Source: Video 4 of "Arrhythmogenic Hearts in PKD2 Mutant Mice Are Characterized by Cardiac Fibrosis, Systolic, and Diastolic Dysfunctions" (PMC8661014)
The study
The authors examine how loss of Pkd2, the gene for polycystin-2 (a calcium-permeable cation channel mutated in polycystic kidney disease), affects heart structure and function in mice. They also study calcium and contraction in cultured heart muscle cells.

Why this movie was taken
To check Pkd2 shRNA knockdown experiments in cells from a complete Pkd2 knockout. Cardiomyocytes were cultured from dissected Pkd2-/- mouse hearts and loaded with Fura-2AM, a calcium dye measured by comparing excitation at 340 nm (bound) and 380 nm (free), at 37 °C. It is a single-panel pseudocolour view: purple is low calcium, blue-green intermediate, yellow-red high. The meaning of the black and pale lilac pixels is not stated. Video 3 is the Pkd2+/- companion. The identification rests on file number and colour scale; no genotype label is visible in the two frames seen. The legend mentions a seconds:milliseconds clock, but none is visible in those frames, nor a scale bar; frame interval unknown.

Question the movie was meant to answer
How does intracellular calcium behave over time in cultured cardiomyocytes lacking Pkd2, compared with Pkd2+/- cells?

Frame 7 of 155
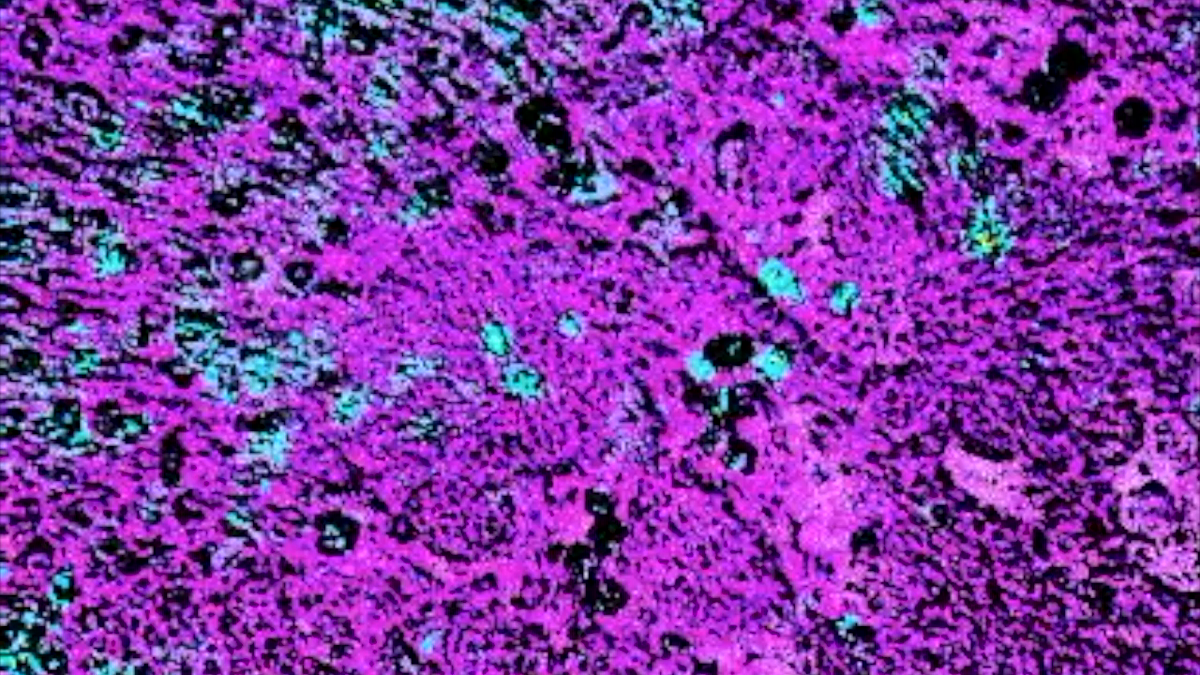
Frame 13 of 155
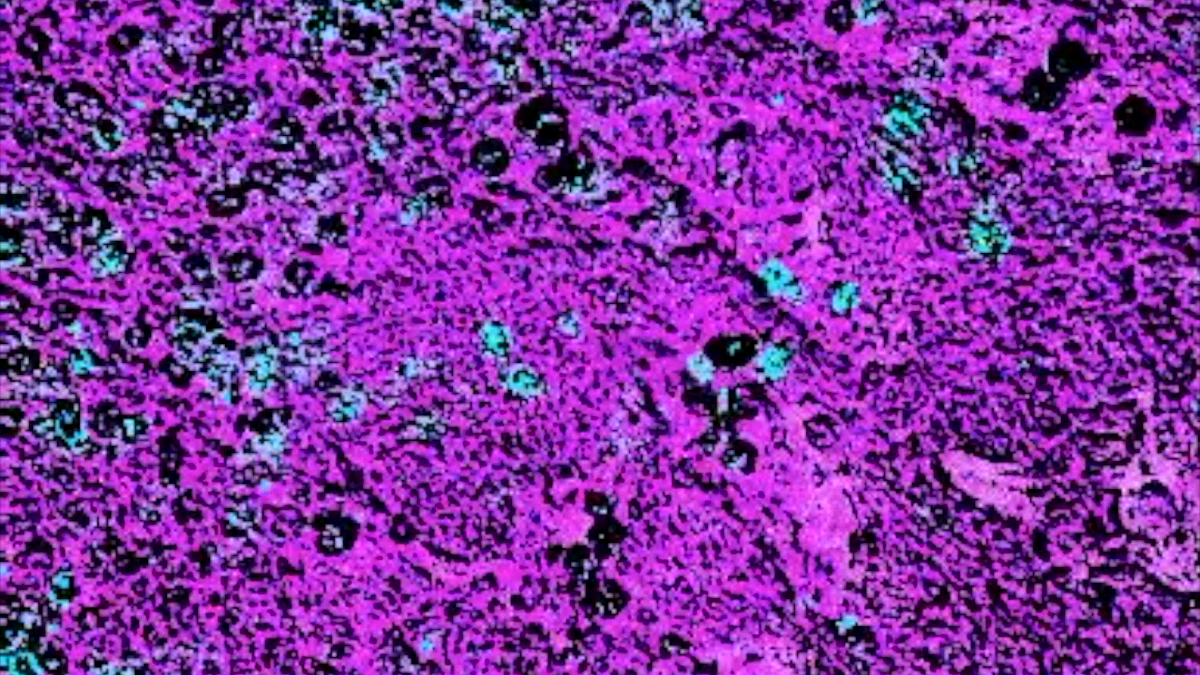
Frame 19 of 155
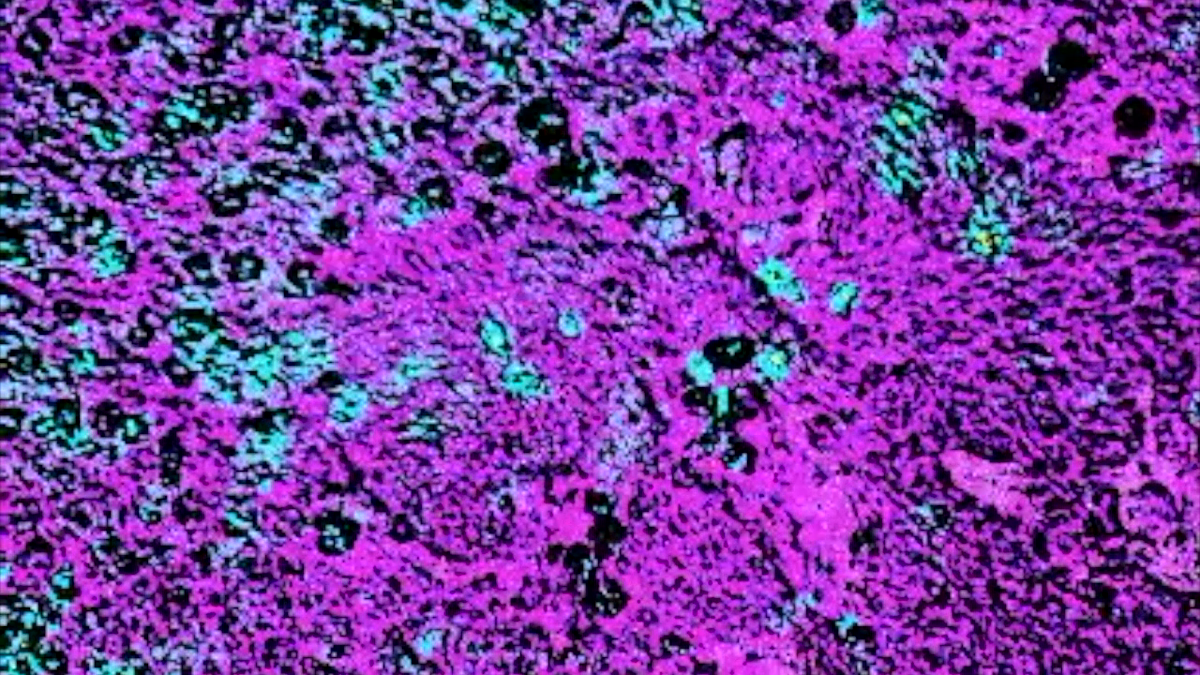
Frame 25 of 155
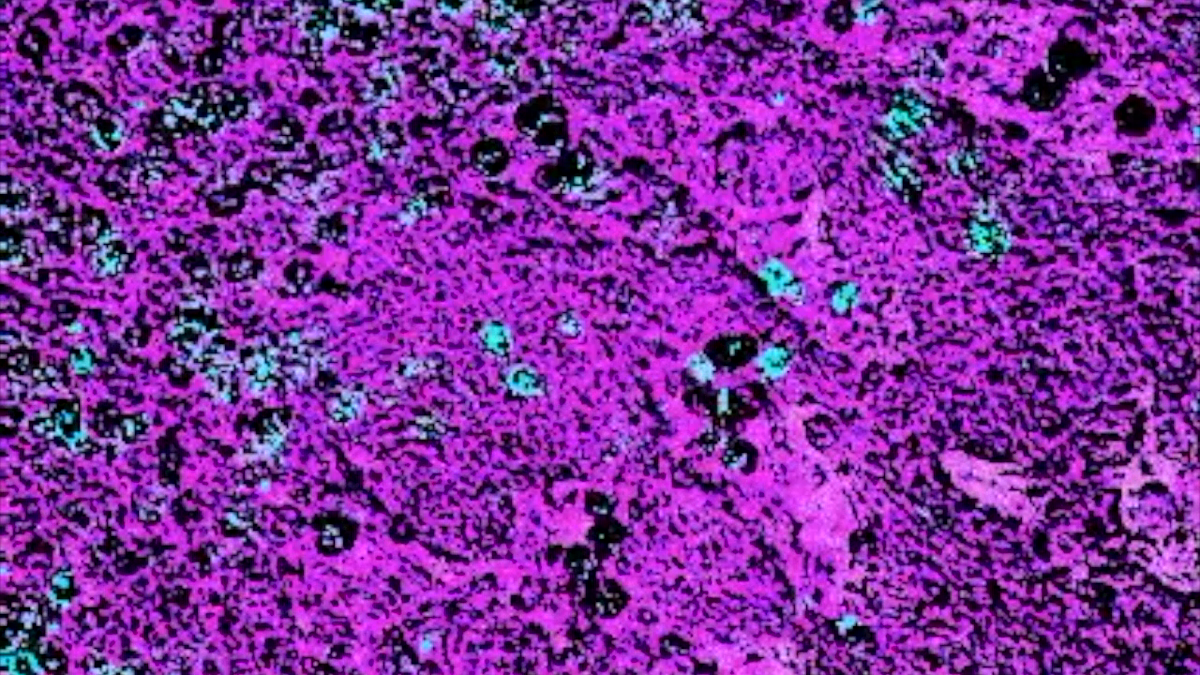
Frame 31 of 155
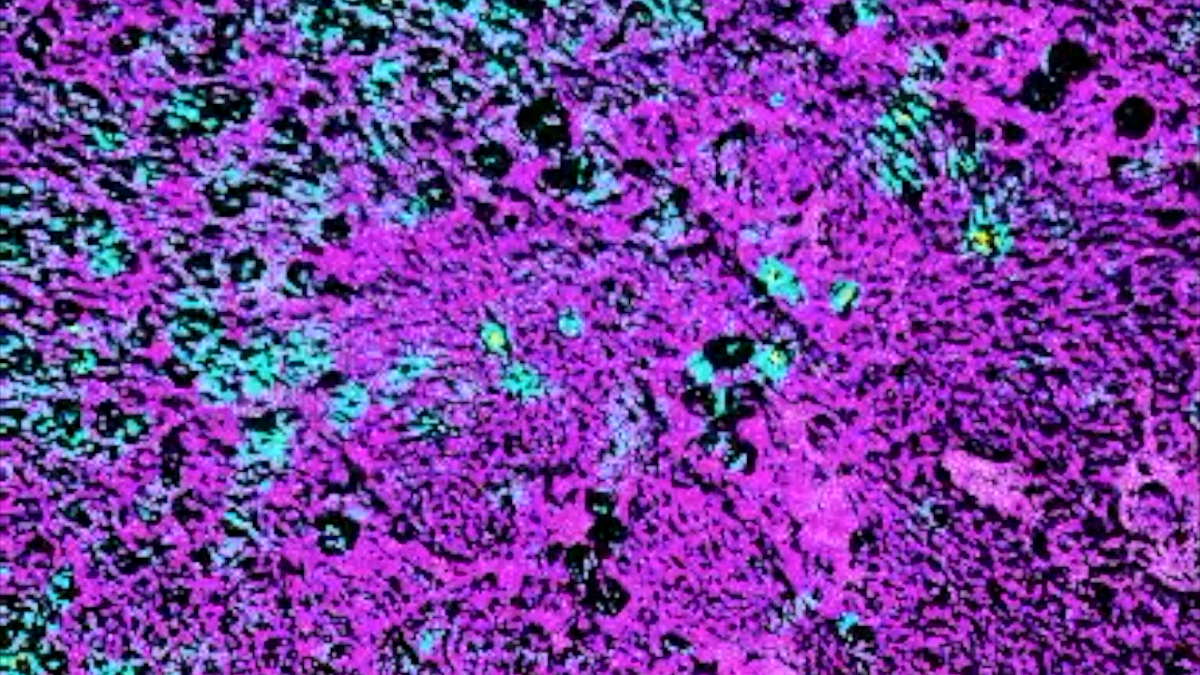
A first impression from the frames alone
Group beating: three runs of three beats, with pauses that are whole multiples of the beat interval. Frames: calcium rises with contraction at 7, 19, 31; 67, 79, 91; and 115, 127, 139, always 12 frames apart within a run. The gaps between runs are 36 and 24 frames, or three and two basic intervals, as if two beats and then one were dropped. The beat due at 151 is also missing, because the image there shows a further fall without streaking, so the third run seems to end after three beats as well. All nine rises fall on alternate held images and none on the others. A steady rhythm drifting against the sampling should also place highs on the other images. Knowledge: pauses that are multiples of a basic interval suggest a pacemaker that keeps firing while conduction into the tissue intermittently fails, as in 4:3 block. Inference: an intermittent exit or conduction block, or a pacemaker that stops after three beats, perhaps through calcium or sodium loading. Only three groups were seen, each interval is quantised to one held image, and a link to Pkd2 loss is untested.

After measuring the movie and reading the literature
Knockout heart cells beat in threes, then pause
In one four-second movie, heart muscle cells lacking Pkd2 beat three times, rest, and repeat this so that nine beats fall in three groups, but the imaging is too slow and too short to show that the pauses are exact multiples of the beat or caused by blocked conduction, and the control cells pause too.

The mechanism cannot be tested here: that needs minutes of fast recording and several cultures per genotype, and this is one 3.9 s movie. What can be said is that the Pkd2-/- culture beats nine times, in three groups of three.

The movie holds 26 real images, each shown for six video frames. Tissue moving between the two fura-2 exposures probably causes the streaks. Streaking marks nine of nine beats, and every other image lies below the weakest beat. With a leave-one-out baseline, 10-24 of 60 blocks streak at each beat and none in images inside the pauses or at the due beat at 151. Cyan area is less clean: image 145 overlaps the weakest beats. No copied image was found.

Stamped panels in the supplement give 0.151 s per image. Beats are about 0.30 s apart, pauses 0.91 and 0.61 s, mean rate 137 per minute.

The whole-multiple claim is weak. A pause is known only to half a beat either way, so any pause lies near a multiple. Both gaps are even numbers of images, which arbitrary pauses give about 25% of the time. One clock of 0.289-0.316 s also fits all nine beats, so block is allowed, not shown. I saw no focus firing through a pause, but injected half-strength beats were mostly missed, so a weak or distant focus is not excluded. Equal runs are one of 28 orders of these gaps, chosen after seeing them. Streaking is strongest in the first beat and weakest in the second in three of three runs, but cyan follows that order in just one; camera timing may explain it.

The single Pkd2+/- movie is also irregular, with clear rises about three to seven images apart, though not in threes. Irregular pausing is therefore not confined to complete loss.

The paper does not discuss grouping in cultures in the passages read. Its panel strip shows the first three beats. Its plotted Pkd2-/- trace is nearly regular at about 0.6 s and does not match this movie; the Pkd2+/- trace is the irregular one. Isolated knockout hearts are reported as irregular.

The nearest opened paper finds runs of short intervals and longer pauses in wild-type mouse cultures (PMC9541716); rat monolayers pause between bursts (PMC4452796). Left as new are three equal triplets in one culture. I judge this ordinary intermittent beating (about 75%); block, self-stopping bursts and a role for Pkd2 remain undecided.

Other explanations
1. Regular pacemaker with intermittent exit or conduction block: about 0.12. Untested. FOR: gaps of 6 and 4 images fit two and one dropped beats; one clock of 1.91-2.09 images (0.289-0.316 s) fits 9 of 9 beats. AGAINST: a pause is known only to half a beat interval either way, so any pause lies near a multiple; pauses of arbitrary length make both gaps even in about 25% of simulations. No focus is seen firing in a pause, but this is weak evidence: after injecting beat streaks into image 49, half-strength beats were found in at most 19% of upper-left blocks and usually none, and full-strength ones in 38-100%. A weak, small, or outside focus would be missed.

2. Bursting by a source that stops after about three beats (overdrive suppression, sodium/calcium loading, brief re-entry): about 0.10. Untested. FOR: equal run lengths, strongest streaking after each rest. AGAINST: three runs only; cyan does not climb steadily through runs two and three (0.062/0.031/0.066; 0.066/0.023/0.048). Not separable from rival 1.

3. Export, reordering or sampling artefact: about 0.03. AGAINST: even holds, gradual fades through 37-55 and 97-109, no exact duplicates, Video 3 not tied to alternate images. Aliasing should not take levels below the in-run troughs for several images (inference). Images omitted inside a pause cannot be excluded.

4. Effect of Pkd2 loss (could accompany 1 or 2, so not added to the total): untested; one movie per genotype, and the Pkd2+/- movie is also irregular.

The pause fade occurs in all 60 blocks (0.20-0.46), so some may be global ratio background.

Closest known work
Nearest opened: PMC9541716 (passages), wild-type neonatal/fetal mouse ventricular cultures. Same: irregular intervals with runs of short ones and longer pauses; origin switches often. Differs: 15-min electrode recordings, wild type, no equal triplets in the passages read. Left as new: three equal triplets in a Pkd2-/- culture, one movie.

PMC4452796 (passages): neonatal rat monolayers. Same: occasional pauses between bursts of faster beats. Differs: pauses defined as over 3 s; substrate effect; no run-length count seen.

PMC13039962 (passages): PKD2 knockdown in human stem-cell cardiac tissue weakens force without changing spontaneous frequency; no grouping in the passages read.

PMC21500 (Bub et al. 1998, Bursting calcium rotors in cultured cardiac myocyte monolayers): title only, from a reference list; could not be opened, a lead only.

PMC4833351 (Pkd2+/- mice, altered calcium handling) and PMC12905712 (grouped beating in human sinoatrial Wenckebach): search openings only, not opened.

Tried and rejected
Reordering or duplication: no exact repeats; 49/61 and 121/133 are close (9.9, 7.9) but further apart than 133/136 (4.7). Focal firing at due times 43, 55, 103 and 151: no coarse block passes z=4; on the fine grid one block passes at 55 (z 4.7), as expected of occasional noise since image 1 has two (max 7.8). The injection test shows this search cannot see half-strength beats, so my first, stronger statement is withdrawn. A rise in colour score at 61, before the beat at 67, is field-wide and unstreaked and off the assumed grid; cause unknown. Streaking does not rise with transients in Video 3, so colour was used there. Correlation with the median tissue pattern was less clean than streaking. Frame 136 step: probably compression refresh, unproved.

